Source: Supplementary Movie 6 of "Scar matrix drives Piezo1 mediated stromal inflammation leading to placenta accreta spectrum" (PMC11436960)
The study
The authors culture human endometrial stromal fibroblasts on gels that mimic either a uterine caesarean scar or normal endometrium, and study how these fibroblasts and the signals they secrete affect extravillous trophoblasts, the fetal cells that enter the uterine lining in pregnancy.

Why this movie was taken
It is part of a 3D chemotaxis test of single cytokines. Trophoblasts are embedded in 1 mg/ml collagen I gel in a microchannel (stated as 1 mm wide, 70 µm high) between two chambers. The left side is labelled Vehicle and the right side IL-8 (100 ng/ml recombinant human IL-8 in the methods). Single panel: greyscale transmitted light with an orange overlay. The orange is probably H2B-mCherry, a nuclear label, in the human trophoblast line HTR8/SVneo; the paper also ran this assay on primary trophoblasts, and the file does not say which are shown. The printed clock runs from 0 to 2570 min over 258 frames, about 10 min apart. No scale bar is visible in the frames supplied.

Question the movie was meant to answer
How do trophoblasts in a collagen gel move when IL-8 is supplied from one side, and does their movement have any directional bias?

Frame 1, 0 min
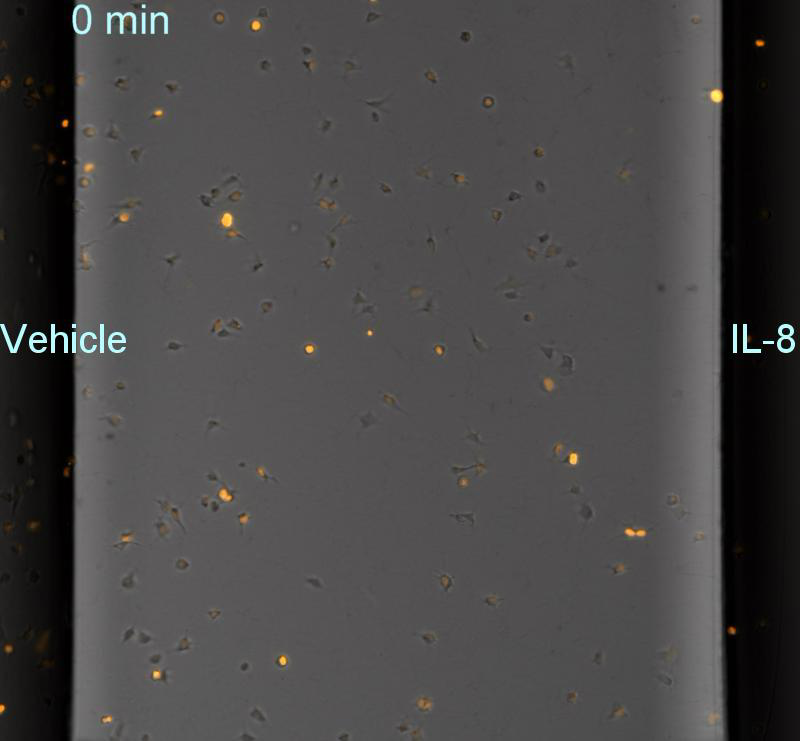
Extravillous trophoblasts are fetal cells that leave the placenta and invade the uterine lining, crawling through a matrix rich in fibrillar collagen. Here trophoblasts, probably HTR8/SVneo with H2B-mCherry-labelled chromatin, sit in collagen I between a vehicle chamber and an IL-8 chamber. A cell moves by pushing out actin-driven protrusions, gripping fibres through integrins and pulling its body forward. In other cells, IL-8 acts through CXCR1 and CXCR2, and uneven receptor activation can bias where protrusions form; without such a cue, cells wander. The experiment asks whether IL-8 steers these cells, or only makes them move more. The gradient itself is invisible; a protein this small should cross the gel within hours.

At 0 min the trophoblasts are dispersed singly and in small groups, somewhat more densely toward the vehicle side, an imbalance to remember when judging later positions. Many have already gripped the matrix, with angular bodies and thin processes pointing in various directions and no obvious shared polarity; others are still round. H2B signal varies widely. The brightest compact nuclei could be high expressors, mitotic or dying cells, and one closely paired set toward the IL-8 side suggests a recent division. One frame cannot show migration.

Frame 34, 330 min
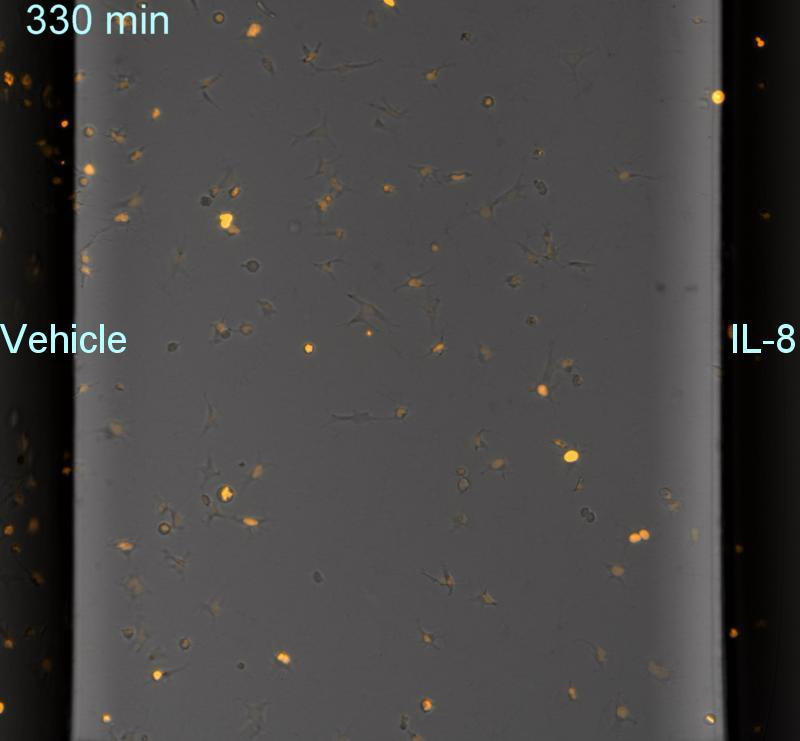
The trophoblasts are now probing the collagen more than travelling through it. Many compact, angular cells have become spindle-shaped or branched, consistent with actin-driven processes gaining integrin grip on the fibres. These processes run along the channel axis, across it and obliquely, and most traceable bright nuclei shift only a short way without a common heading. IL-8 has probably had time to spread across the gel, yet no collective bias toward it is evident. Without an IL-8-free control, the spreading could simply be recovery after embedding.

Some cells instead retract and round up. One broad, weakly labelled cell in the IL-8-side half is round by 280 min and a touching doublet by 330 min, which fits mitotic rounding and division, so proliferation will also alter local cell numbers. The bright nuclear pair noted earlier stays together, compatible with post-mitotic sisters or a binucleate cell. A few other round cells barely change, perhaps because they are poorly attached or nonviable.

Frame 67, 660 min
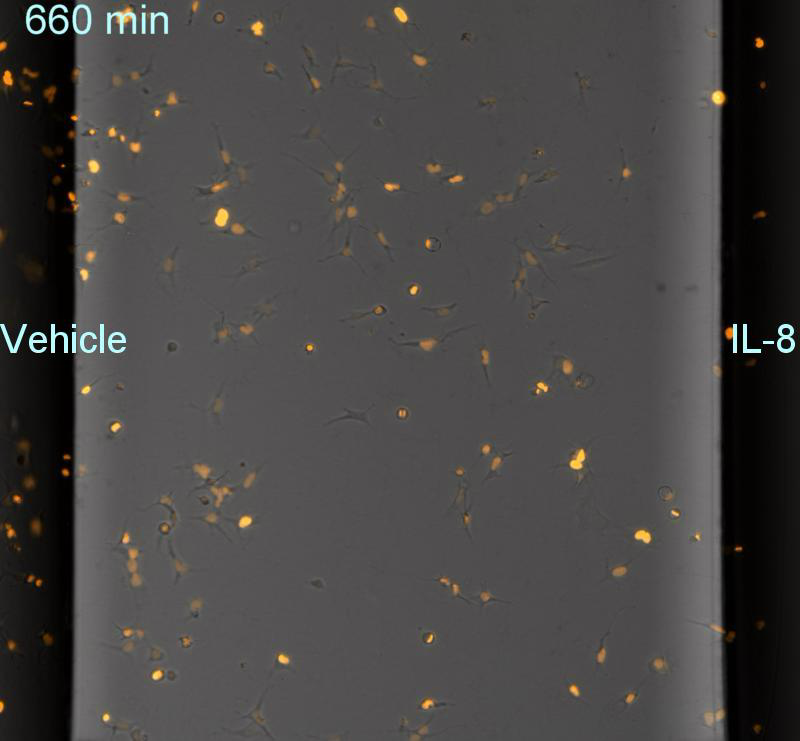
The trophoblasts are now crawling locally and dividing, but they still show no shared turn toward IL-8. More cells have become spindle-shaped or branched, their long axes remain mixed, and many nuclei have shifted only about a body length. Some cells now touch in loose chains and groups, so neighbour contact probably affects their steering as well.

Division is clearer than before. One round cell in the middle of the gel holds an H2B plate at 650 min and two parallel bars at 660 min, which fits metaphase passing into anaphase, and a spindle nearby has rounded up around condensed chromatin since about 630 min. A third round cell is different: from about 510–550 min its chromatin is pressed into a crescent against one side of a swelling clear body, which fits a dying or vacuolated cell better than a slow metaphase. In the vehicle-side half, a round cell carried four-lobed chromatin at 360–390 min and gave way by about 420 min to several dimmer nuclei among spread processes, so it probably divided on a multipolar spindle.

At least one persistently round, unlabelled cell proved viable, because it put out processes by 440 min and became a spindle. The bright pair remains together.

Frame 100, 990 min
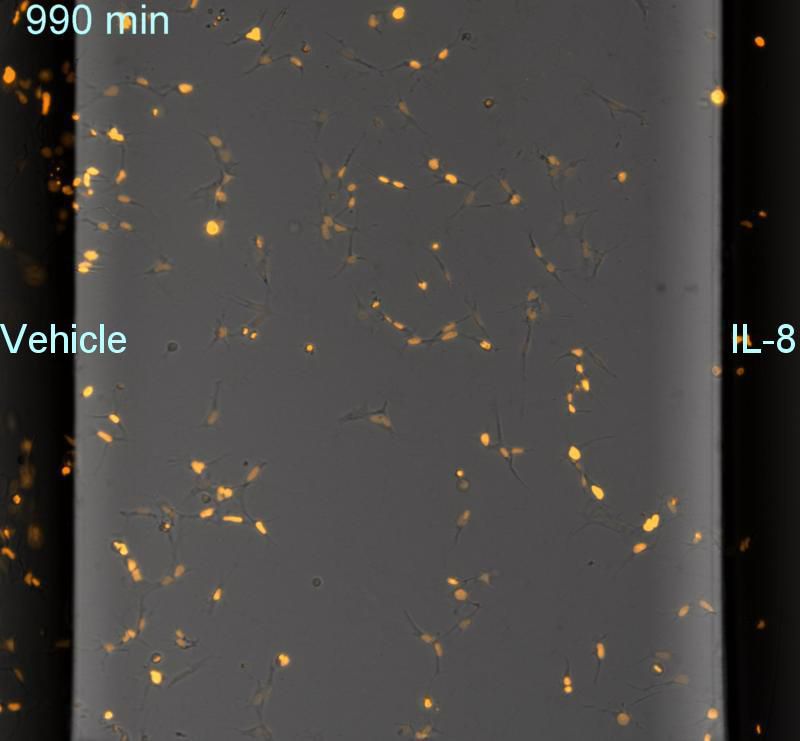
The trophoblasts are now multiplying quickly and linking into short chains, and those in the IL-8-side half begin to edge toward IL-8. Of about 40 nuclei followed there since 660 min, 12 moved more than 15 µm toward IL-8 and one moved away, a mean gain of roughly 7 µm if the gel spans 1 mm; the vehicle-side half shows no such shift. This is slow beside their wandering, and without a control it could be outward dispersal as well as chemotaxis.

Near the vehicle border, two touching neighbours round up, condense their chromatin and divide, one by 800 min and the other by 830 min, and their daughters re-spread by 880 min. Farther into that half, a compact H2B bar at 920–970 min has become two nuclei by 980–990 min. The cell in anaphase at 660 min has flattened into two daughters that still touch.

Proliferation probably helps build the chains in the centre and IL-8-side half, where several nuclei now sit end to end. Sisters may stay in contact while others crawl in, perhaps guided by adhesion or locally aligned collagen.

One bright nuclear pair on the IL-8 side separated by 770 min, so those nuclei belonged to two cells rather than one binucleate cell; another bright pair nearby remains close together.

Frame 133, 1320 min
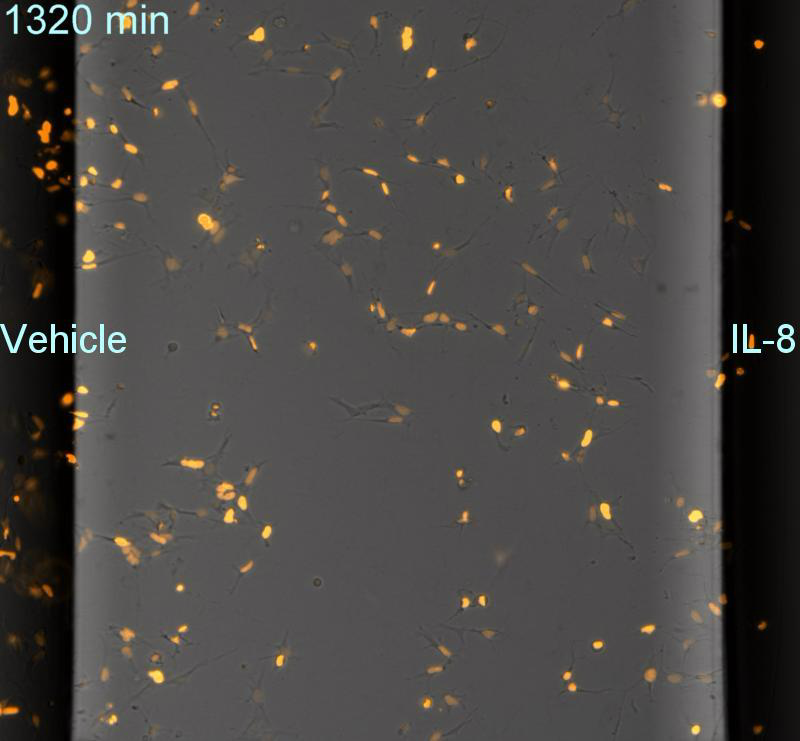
The trophoblasts are now exchanging neighbours as they crawl, so the chains are looser than a stable network. A vertical chain in the IL-8-side half has broken into scattered cells, and the two bright cells beside it have moved farther apart, while the central chain persists. One vehicle-side cell shows how they travel: a long process extended obliquely away from IL-8 by about 1160 min, and its nucleus then followed, leaving a thin trailing process. Probably the front gripped collagen first, and actomyosin then pulled the nucleus forward.

The IL-8-side half continues to drift toward IL-8: of about 43 nuclei followed since 990 min, 16 gained more than 15 µm and six lost it, a mean of roughly 11 µm if the gel spans 1 mm. In the vehicle-side half the balance tips slightly the other way, with several cells near the border moving toward vehicle. Movement toward the nearer edge would fit dispersal from both halves, while the larger shift on the IL-8 side leaves room for attraction.

Division continues: a vehicle-side spindle rounds around an H2B bar at 1290–1310 min and is a doublet by 1320 min. A large bright nucleus there stayed round until about 1260 min, then looked bilobed as dimmer nuclei crowded against it, so overlap is likely.

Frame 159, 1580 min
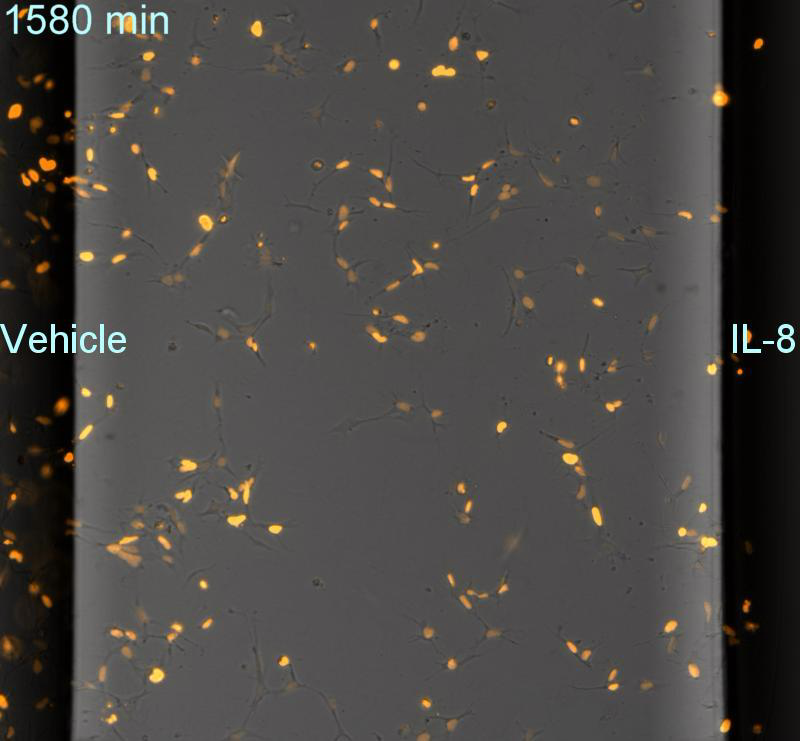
The trophoblasts are still remodelling their contacts, but those in both halves now gain a little ground toward IL-8. Of about 126 nuclei followed since 1320 min, 33 moved more than 15 µm toward IL-8 and 19 away, a mean gain of roughly 7 µm in 260 min if the gel spans 1 mm. Several runs of 65–80 µm start in the centre or IL-8-side half. The gain is small beside the cells' wandering, so dispersal or chance could still contribute.

Edges do not hold the cells. One bright cell ran about 70 µm toward the IL-8 border by 1390 min, then fell back roughly 40 µm by 1580 min, while a neighbour kept advancing and now lies near that border. At the vehicle border one member of a touching pair moved into the gel by 1410 min, so leaving an edge may not need IL-8. Beside the IL-8 border, one bright, lobed nuclear mass became three separate nuclei by 1430 min; division could therefore raise local numbers without chemotaxis.

The central chain breaks up by 1580 min, while in the IL-8-side half dimmer cells bridge the two bright ones. Probably adhesions form and release repeatedly as actomyosin pulls neighbours together or apart.

The bilobed vehicle-side nucleus is now one large, stationary oval, so it has not visibly divided. Nearby, punctate H2B remains fragmented and fixed in place, probably a dying cell.

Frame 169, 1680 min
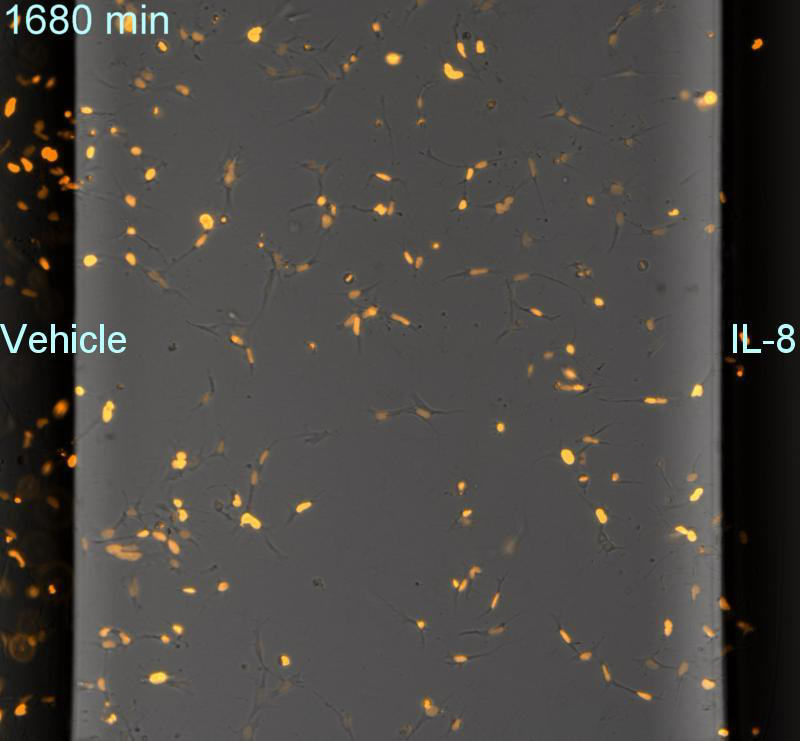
The trophoblasts are still dividing and crawling locally, and the hint of bias toward IL-8 gets no stronger. The clearest mover in the IL-8-side half advanced steadily toward that chamber, stretched between a forward process and a long rear one, as expected when front grip outpaces rear release. If the gel spans the stated 1 mm, it covered very roughly 60 to 70 µm in 100 min. Meanwhile the cell it approached at the IL-8 border, and two others along that border, shifted back into the gel. A touching pair in the centre moved toward vehicle.

At the vehicle border, one cell entered the gel while a neighbour withdrew into the chamber, so cells probably cross this edge both ways.

A round cell high in the IL-8-side half became two nuclei with spread processes, which fits division. A central one carried bar-like chromatin at 1600–1630 min, then gave way to a branched cell, consistent with mitotic exit. Contacts also re-form: nuclei near the IL-8 border now line up in a new oblique chain.

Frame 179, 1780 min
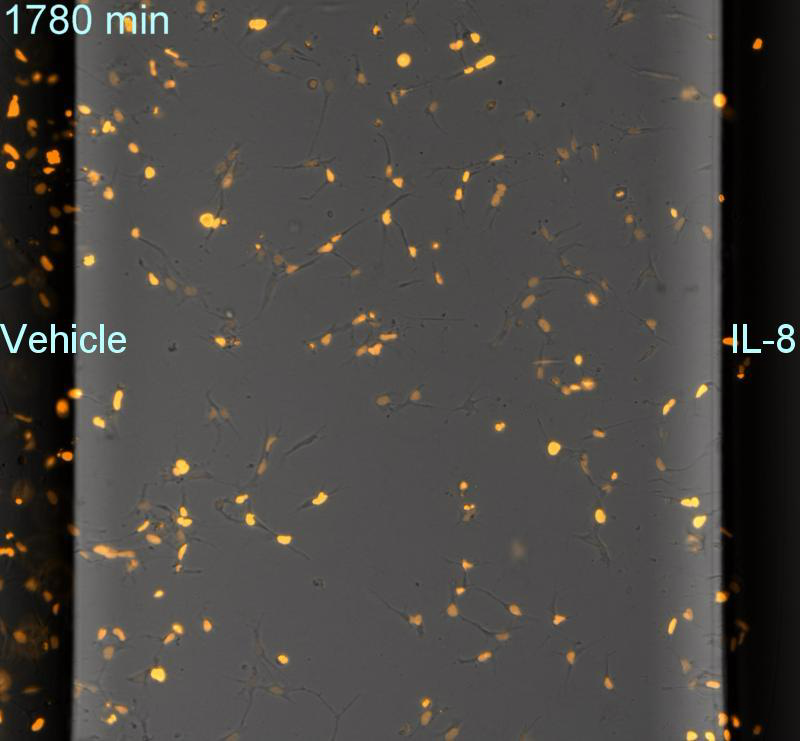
The trophoblasts are still crawling and trading contacts, and in the IL-8-side half runs toward that chamber outnumber runs away. The longest belongs to a bright spindle low in that half: drawn out ahead of a long rear process, it covers roughly 100 µm in 100 min if the gel spans 1 mm and reaches the IL-8 border. The earlier fast mover gained only roughly 20 µm, mostly by 1710 min, then stopped. Of about 73 nuclei followed in that half, 19 gained more than 15 µm and seven lost it; the vehicle-side half stays balanced, so this is a modest local bias rather than a shared march.

Some cells go the other way. In the IL-8-side half, one bright cell drifted steadily away from that chamber, and the oblique chain there lost its member nearest IL-8, which retreated roughly 50 µm.

In the vehicle-side half, a bilobed H2B signal resolved into two nuclei by 1730 min; one cell then moved obliquely into the gel. They could be sisters or two overlapping cells. Nearer the vehicle border, one cell went deeper while another backed toward the edge.

A smooth, round border nucleus turned lobed at 1780 min, suggesting either mitosis or early death.

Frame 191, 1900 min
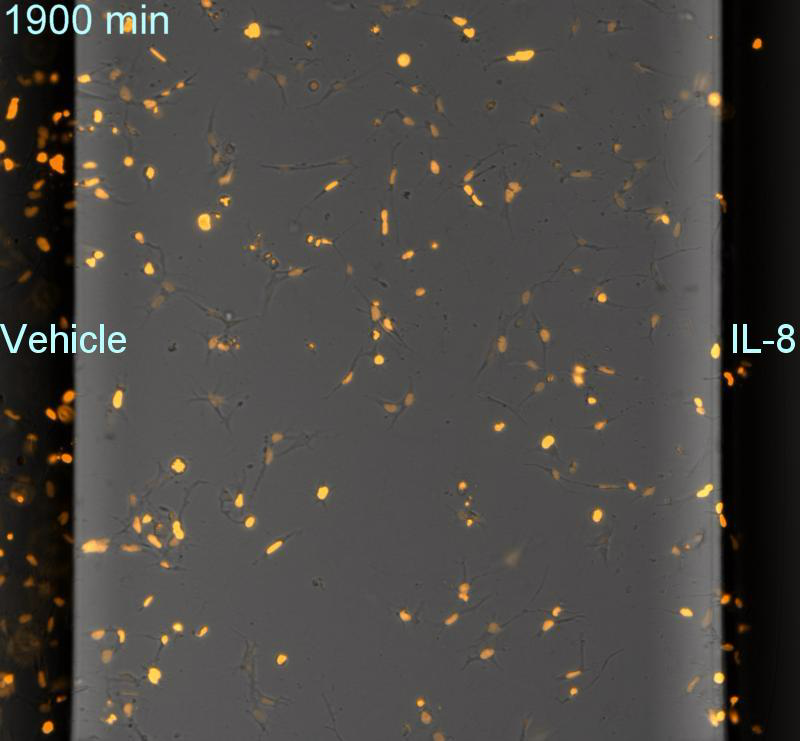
The trophoblasts keep dividing and re-sorting contacts, and runs toward IL-8 are still balanced by runs the other way. The bright upper-centre cell advanced steadily toward IL-8, roughly 55 µm in 120 min if the gel spans 1 mm, and two cells beside the IL-8 border shifted closer to it. Yet a cell lower in that half appears to have retreated a similar distance, so no collective heading emerges.

The lobed nucleus near the vehicle border resolved into two by 1840 min, favouring mitosis over death. Deeper in that half, a weakly labelled cell rounded up around a chromatin bar by 1880 min and looked double at 1900 min, consistent with passage from metaphase into anaphase or telophase. The neighbour of the large, stationary bright nucleus crawled away, then rounded with lobed H2B at 1900 min, which could be mitosis or early death.

The oblique chain near the centre has broken up, while a nearby group regrouped roughly parallel to the gel borders, probably through adhesion and local fibre traction rather than the gradient.

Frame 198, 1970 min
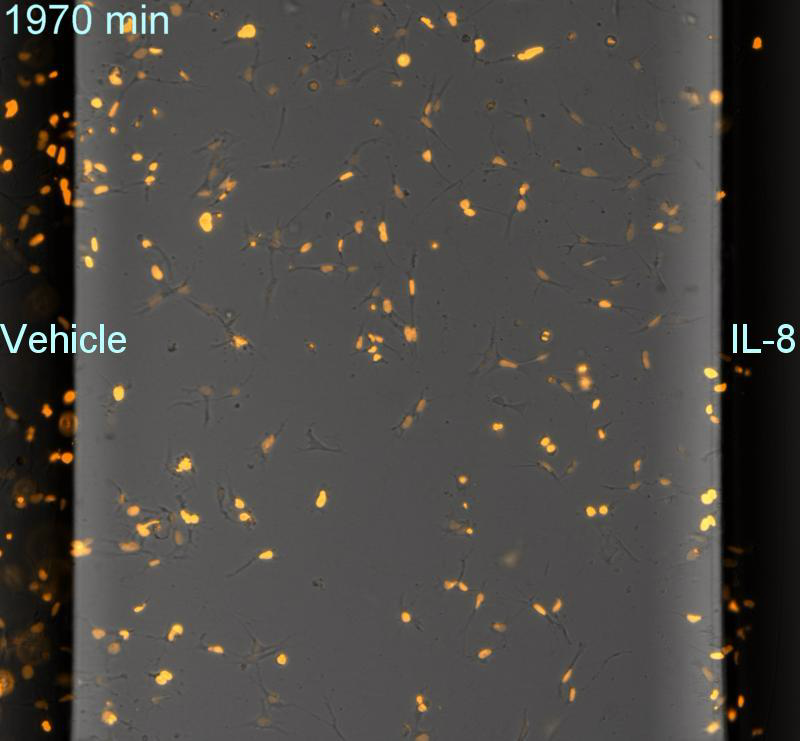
The trophoblasts are dividing in both halves of the gel, while those in the IL-8-side half again gain a little ground toward IL-8. Near the vehicle border, a round cell holds a compact H2B bar at 1910–1920 min and paired bars by 1950 min, so it passes from metaphase into anaphase. Two bright cells in the lower IL-8-side half each give way to close nuclear pairs, one by 1940 min, and a round cell higher there carries a plate at 1950–1960 min and parallel bars at 1970 min, consistent with anaphase.

The lobed neighbour of the large stationary nucleus now favours mitosis over death: its three- or four-armed chromatin separates into several masses by 1940 min and the area re-spreads, probably a multipolar division. Another vehicle-side round cell keeps many-lobed chromatin until about 1970 min, when the lobes begin to part, so it too may be entering a delayed multipolar division.

The upper-centre runner slows to roughly 15 µm toward IL-8. A vehicle-side spindle moves obliquely that way, trailing a long process, while another backs toward vehicle. Of about 81 nuclei followed in the IL-8-side half, 15 gained more than 15 µm and three lost it, a mean of roughly 4 µm in 70 min; the vehicle-side half is closer to balance.

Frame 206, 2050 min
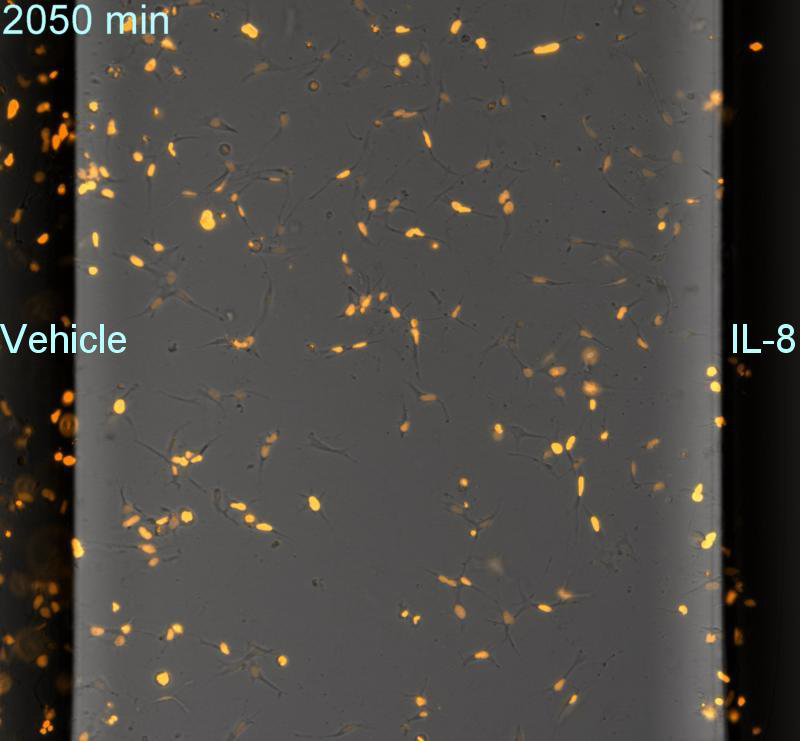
The trophoblasts are now completing several divisions and dispersing their daughters in varied directions, while the population as a whole shifts slightly toward IL-8. In the lower IL-8-side half, one close nuclear pair becomes two spindles drawn apart mainly parallel to the border, to very roughly 60 µm if the gel spans 1 mm. Perhaps local fibres or contacts guide them more strongly than the gradient does. A central cell gives way to two nuclei by 2040 min. The vehicle-side cell with clumped chromatin now holds several nuclei among spread processes, favouring delayed, multipolar mitosis over death.

The upper-centre runner gains another 20 µm or so toward IL-8. Yet the vehicle-side spindle reverses after about 2010 min and lines up with two neighbours, a bright cell nearer the vehicle border backs roughly 35 µm that way, and one near the IL-8 border retreats slightly. Of about 184 nuclei followed, 28 moved more than 15 µm toward IL-8 and 17 away, a mean gain under 3 µm in 80 min. At the vehicle border, stretched cells straddle the edge by 2000–2020 min and then cluster just inside the gel, which supports entry from that chamber.

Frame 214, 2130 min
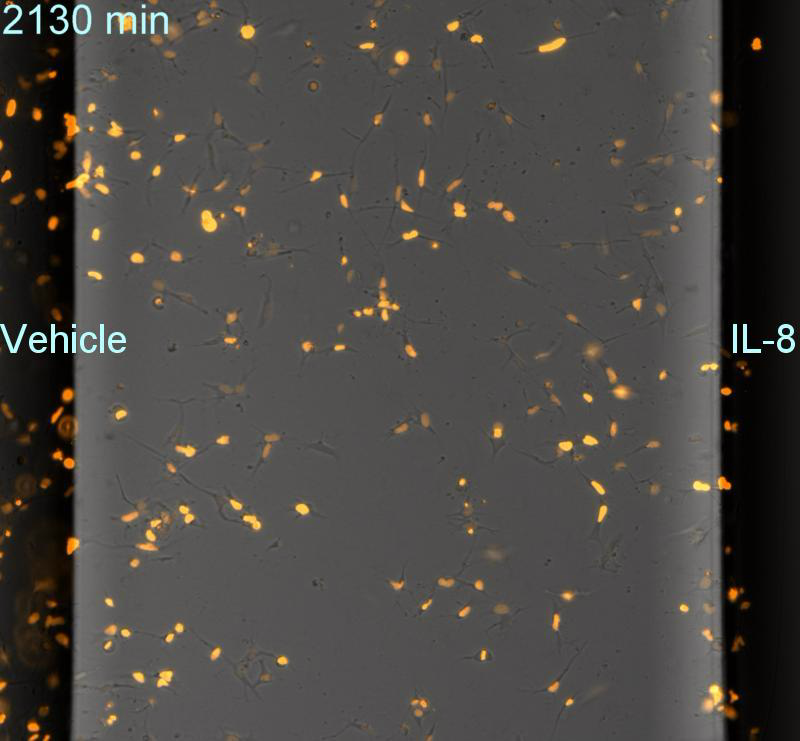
A few trophoblasts at the IL-8 edge now slip partly or wholly past it, and inside that half more of the movers gain ground toward IL-8 than lose it. At the lower IL-8 border, one bright cell moves along the edge to meet another by 2080 min and lies just beyond it by 2120 min; higher up, one of a bright pair straddles the edge by 2120 min. This fits attraction to IL-8, but cells cross the vehicle border too, so a freely permeable edge could suffice.

Deeper in that half, one cell travels roughly 45 µm toward IL-8, slowing after 2090 min, while another, nearly still until then, goes about 40 µm the opposite way. Of about 73 nuclei followed there, 18 gained more than 15 µm and seven lost it; in the vehicle-side half the count is eight against 13, so the bias stays local. The upper-centre runner stalls. The two separated spindles below part slightly more until 2090 min, then draw back together, so their separation was not lasting dispersal; contact or fibre tension may recouple them.

Near the vehicle side, a round bright cell's H2B becomes lobed by 2090 min and two nuclei separate by 2130 min, consistent with division.

